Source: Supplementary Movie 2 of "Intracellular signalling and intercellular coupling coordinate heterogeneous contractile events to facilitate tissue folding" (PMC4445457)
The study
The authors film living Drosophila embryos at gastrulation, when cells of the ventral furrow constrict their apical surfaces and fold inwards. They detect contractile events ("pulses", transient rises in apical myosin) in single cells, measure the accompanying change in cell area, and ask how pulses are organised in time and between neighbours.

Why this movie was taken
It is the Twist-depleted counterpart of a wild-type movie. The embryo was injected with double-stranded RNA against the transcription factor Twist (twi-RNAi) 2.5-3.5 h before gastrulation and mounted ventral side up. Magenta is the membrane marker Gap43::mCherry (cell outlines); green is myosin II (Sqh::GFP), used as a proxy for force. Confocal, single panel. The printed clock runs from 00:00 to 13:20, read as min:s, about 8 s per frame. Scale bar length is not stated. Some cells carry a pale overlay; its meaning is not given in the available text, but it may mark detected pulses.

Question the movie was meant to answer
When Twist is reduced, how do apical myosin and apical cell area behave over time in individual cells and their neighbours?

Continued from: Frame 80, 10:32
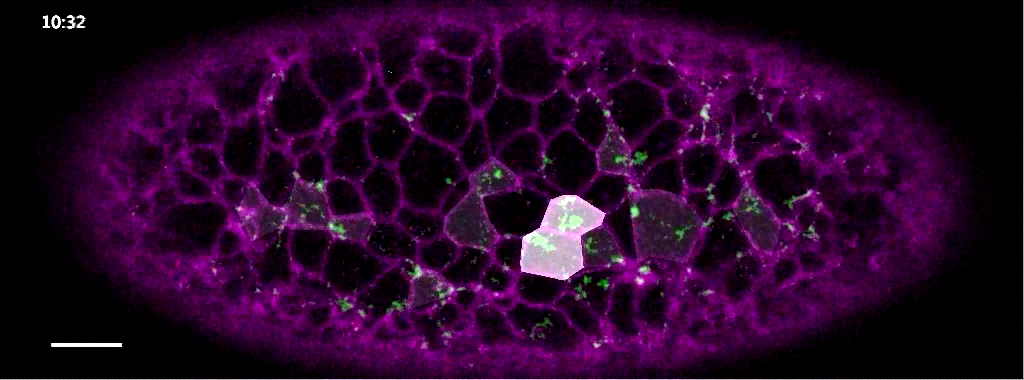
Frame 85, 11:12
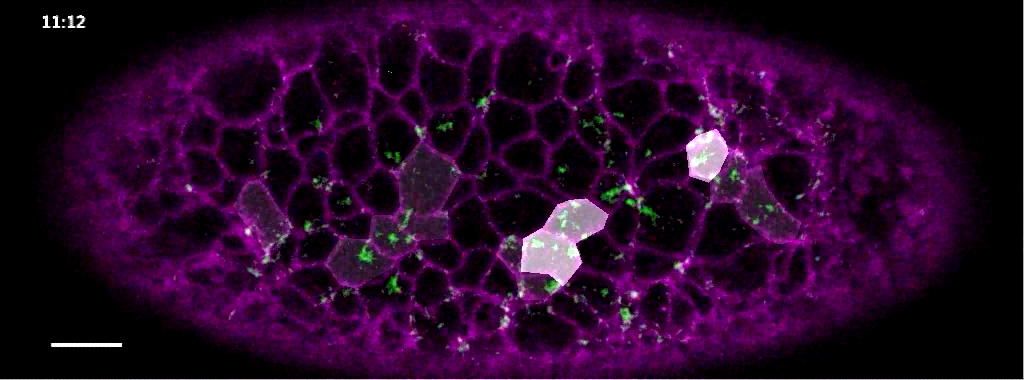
Pulses are still being handed between touching cells, at a similar rate (about eleven cells marked), and members of one active group keep very different amounts of shrinkage. The two large cells pulsing together at 10:32 thin their dense myosin into scattered foci by 11:12. The upper one nevertheless stays roughly a quarter smaller than at 09:52, while the lower keeps nearly all its area, so sharing a pulse did not give the two apices the same outcome. The third bordering cell loses its medial myosin and marking by 11:12 and stays open, while a cell on the pair's other side is marked by 10:56.

Nearer one end of the sheet, a cell with small foci at 10:40 is marked by 10:48, builds myosin and narrows modestly; a bordering cell becomes active by 11:12. Tension or shared Rho1 activity fits, without excluding chance.

The large cell unmarked by 10:48 remains wide but keeps a junctional focus. From 11:04 myosin grows there and across the nearby vertex in adjoining unmarked cells, perhaps seeded by that residue, while a small cell above becomes narrower. No furrow forms.

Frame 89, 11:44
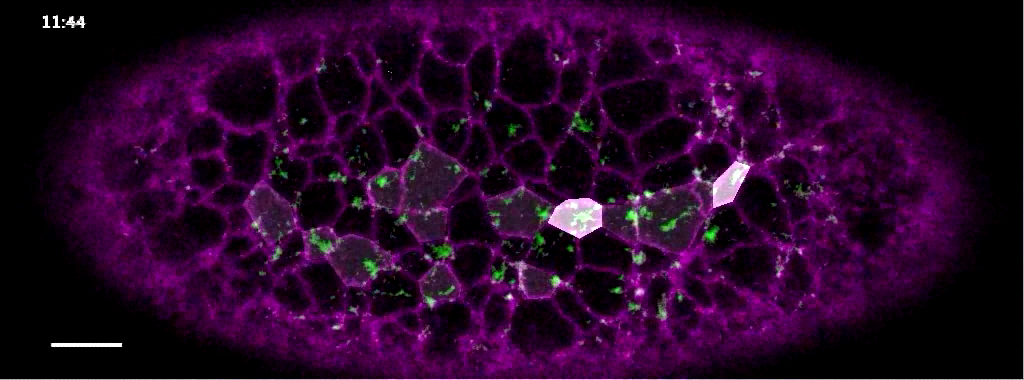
A row of touching cells now contracts together, and pulse onset travels along it. The vertex myosin that appeared at 11:04 expands into a large cell and along the junction with its smaller partner. Both are marked by 11:20, and by 11:36 the large cell also carries a separate medial band. The next cell along, the upper of the earlier large pair, goes quiet at 11:20, then fires again by 11:36 with dense medial myosin and looks modestly smaller. The cell beyond it is marked at 11:44. This order fits tension or shared Rho1 activity, though the re-firing cell may simply be resetting on its own schedule.

The large cell barely shrinks while its partner tapers, so one shared actomyosin source deforms neighbours unequally, probably because their apices resist differently. A small, strongly filled cell near the row's end narrows to an elongated shape by 11:44; whether it holds is open. About thirteen cells are marked, and no furrow forms.

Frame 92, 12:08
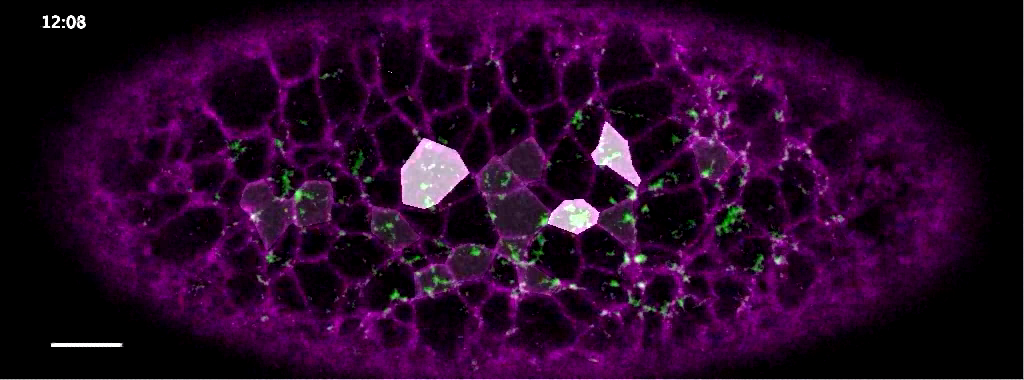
Pulsing is moving outward from the active row while the row's large cell relaxes. That large cell keeps its medial band through 11:52, then loses its marking by 12:00 and most of its myosin by 12:08, and stays wide; the unmarked cell beside it meanwhile builds a dense cluster. The re-fired cell farther along keeps dense medial myosin throughout and shrinks further. This is its third strongly filled pulse since 08:56, and its apex is now less than half as large as then, so repeated pulses with retained gains can constrict even a large apex stepwise. The small cell that had become elongated by 11:44 is unmarked from 11:52 yet remains a thin sliver with myosin along it.

The re-fired cell's neighbour, marked at 11:44, loses medial specks but keeps a focus at their shared edge. Around that neighbour, a small cell is marked by 11:52 and gathers foci, another with growing myosin is marked by 12:00, and a third with almost none by 12:08. Tension or shared Rho1 activity could produce this spread, without excluding chance.

Away from the row, a large cell unmarked from 11:52 is strongly filled at 12:08 with only scattered myosin. About fifteen cells are marked, and no furrow forms.

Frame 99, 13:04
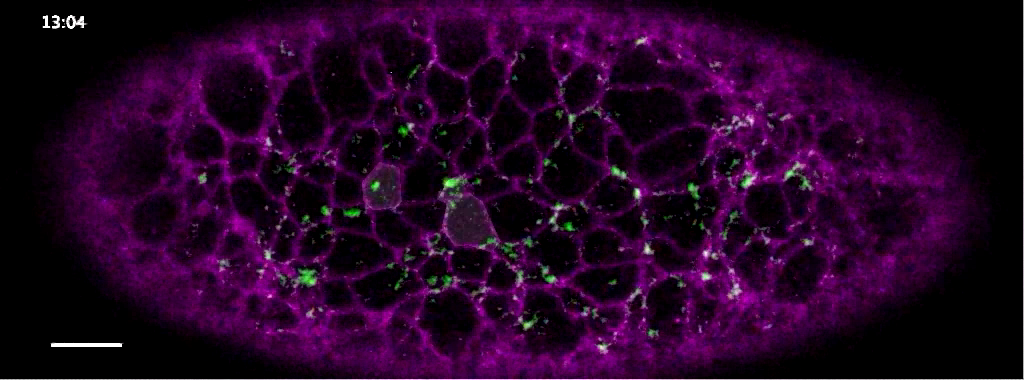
Myosin pulses continue as the recording nears its end, so the fall from about fifteen marked cells to two probably reflects incomplete late detection rather than quiescence: dense clusters persist in many unmarked cells at 13:04. The large, strongly filled cell, which I had described as holding only scattered myosin, gathers it into medial foci by 12:24. These shift toward one edge by 12:32, and the cell is about a quarter smaller by 12:56, probably as contractile flow pulls its cortex against that junction. Myosin also builds in the small cell across that edge and is dense there at 13:04, fitting shared Rho1 activity or tension.

The re-fired cell disperses its medial cluster into edge foci by 12:48 and stays at less than half its 08:56 area through 13:04, so its stepwise shrinkage outlasts this pulse too.

Below the large cells, myosin lines successive junctions of small neighbours by 12:32, then fragments by 13:04. That multicellular link is again transient, and no furrow forms.

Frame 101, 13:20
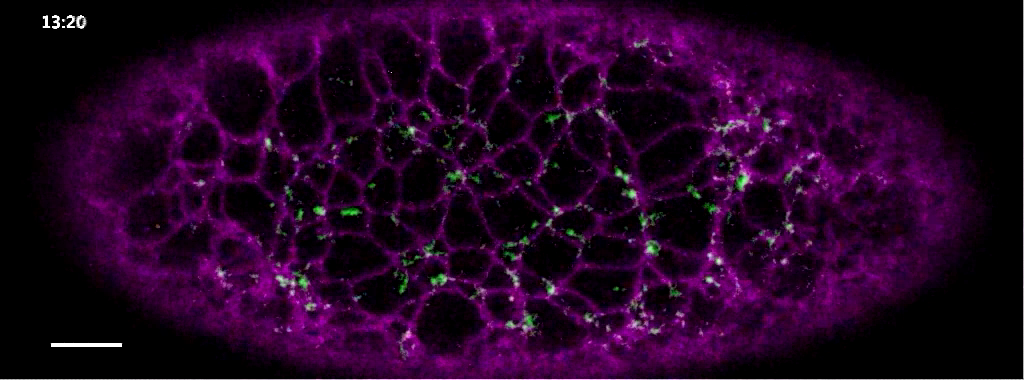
One small cell carries its contraction almost to apical collapse, while the sheet around it stays open. This is the small cell across the edge from the large, strongly filled cell. It keeps dense myosin through 13:12, when its outline is a tiny ring; by 13:20 no ring is resolved and neighbouring junctions converge on a myosin focus. The large cell now tapers toward that point, probably drawn into the vacated space through shared junctions. The cluster is already thinner at 13:20, so whether the collapse holds is unknown; the apex may also have slipped below the focal plane.

The other cell marked at 13:04 largely loses its myosin focus without obvious shrinkage. The re-fired midline cell, last marked at 12:40, reopens slightly but still has about half its 08:56 area. No cell is marked at 13:20 although clusters persist, supporting incomplete late detection.

After 13 minutes, Twist-depleted cells still pulse, often beside one another. Most pulses were reversed, a minority left a lasting loss, myosin stays in separate clusters, and no furrow has formed. This fits a weakened but not absent ratchet, without identifying the missing molecular link.

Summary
Ventral cells assemble myosin II on their apical cortex, pull on shared junctions, and disassemble it. In wild type, Twist-dependent signalling makes myosin persist, so each pulse's shrinkage is kept and the sheet folds. Here, with Twist reduced, pulsing continues but only a minority of pulses keep their gains. At 00:00 the sheet is unfolded, its apices unequal and myosin sparse. Clusters then form and disperse, mostly within tens of seconds. Activity rises and falls: about a dozen cells are marked at 04:08, five at 04:56 and fifteen at 08:56. Adjoining cells often fire together or in turn (05:04-05:20, 10:16-10:32, 11:20-11:44), and some re-fire. After pale-filled pulses, the large majority, apical area typically returns to its starting value; after strongly filled ones it typically stays about a fifth smaller 40-80 s later. A large midline cell halves its area over three such pulses (08:56-12:40). Short junctional myosin bands appear and break up. By 13:20 myosin is more than ten times its starting level, yet it remains in separate clusters, wide apices persist and no furrow has formed. Retention in too few cells probably explains this.

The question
The movie answers much of it. Single cells still pulse, but most constrictions reverse (01:04-01:12, 01:52-02:32), while some hold (02:56-03:12, 05:36-06:00, 10:00-10:32). Retention is therefore reduced, not absent. In other work, twist-mutant constrictions are mostly reversed, and retention follows the myosin left after a pulse (PMC7054018). The companion wild-type movie shows the contrast: strongly filled cells multiply to about two dozen by 04:34, a linked myosin network spans the tissue by 05:28, and the furrow forms by about 06:00; here only about six cells at most are strongly filled at once. Neighbours start pulses within 24 s of each other about 1.4 times as often as with shuffled timings, but only 1.1 times, no longer clearly beyond chance, once slow changes in activity are preserved. Triggering is not shown. The overlay probably marks detected pulses but misses some, especially late, and residual Twist is unmeasured.

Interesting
1. Myosin rises more than tenfold without a furrow, many clusters lying at junctions and vertices by the end. Contractile activation may keep rising, perhaps through Snail or residual Twist, while stabilisation lags. I am confident of the rise, unsure of its cause. Quantify myosin alongside a Rho1 activity sensor in twist and snail mutants.

2. The fill seems to sort pulses by outcome: about nine in ten measured strongly filled pulses left more than 10% loss after 40-80 s, against under a quarter of pale ones. Starting apical area did not clearly predict retention. It probably marks ratcheted pulses, but if area defined the classes the agreement is partly built in. Confidence is moderate. Measure the myosin remaining after each pulse and test whether it alone predicts retention.

3. A focus left beside a junction grew again when one cell re-fired (07:20-07:36), and another preceded myosin growth across a vertex (11:04-11:20). Residual assemblies might seed the next pulse. Confidence is low, with few examples. Test whether new clusters start at old foci more often than chance, then locally inhibit Rho1 there with optogenetics.

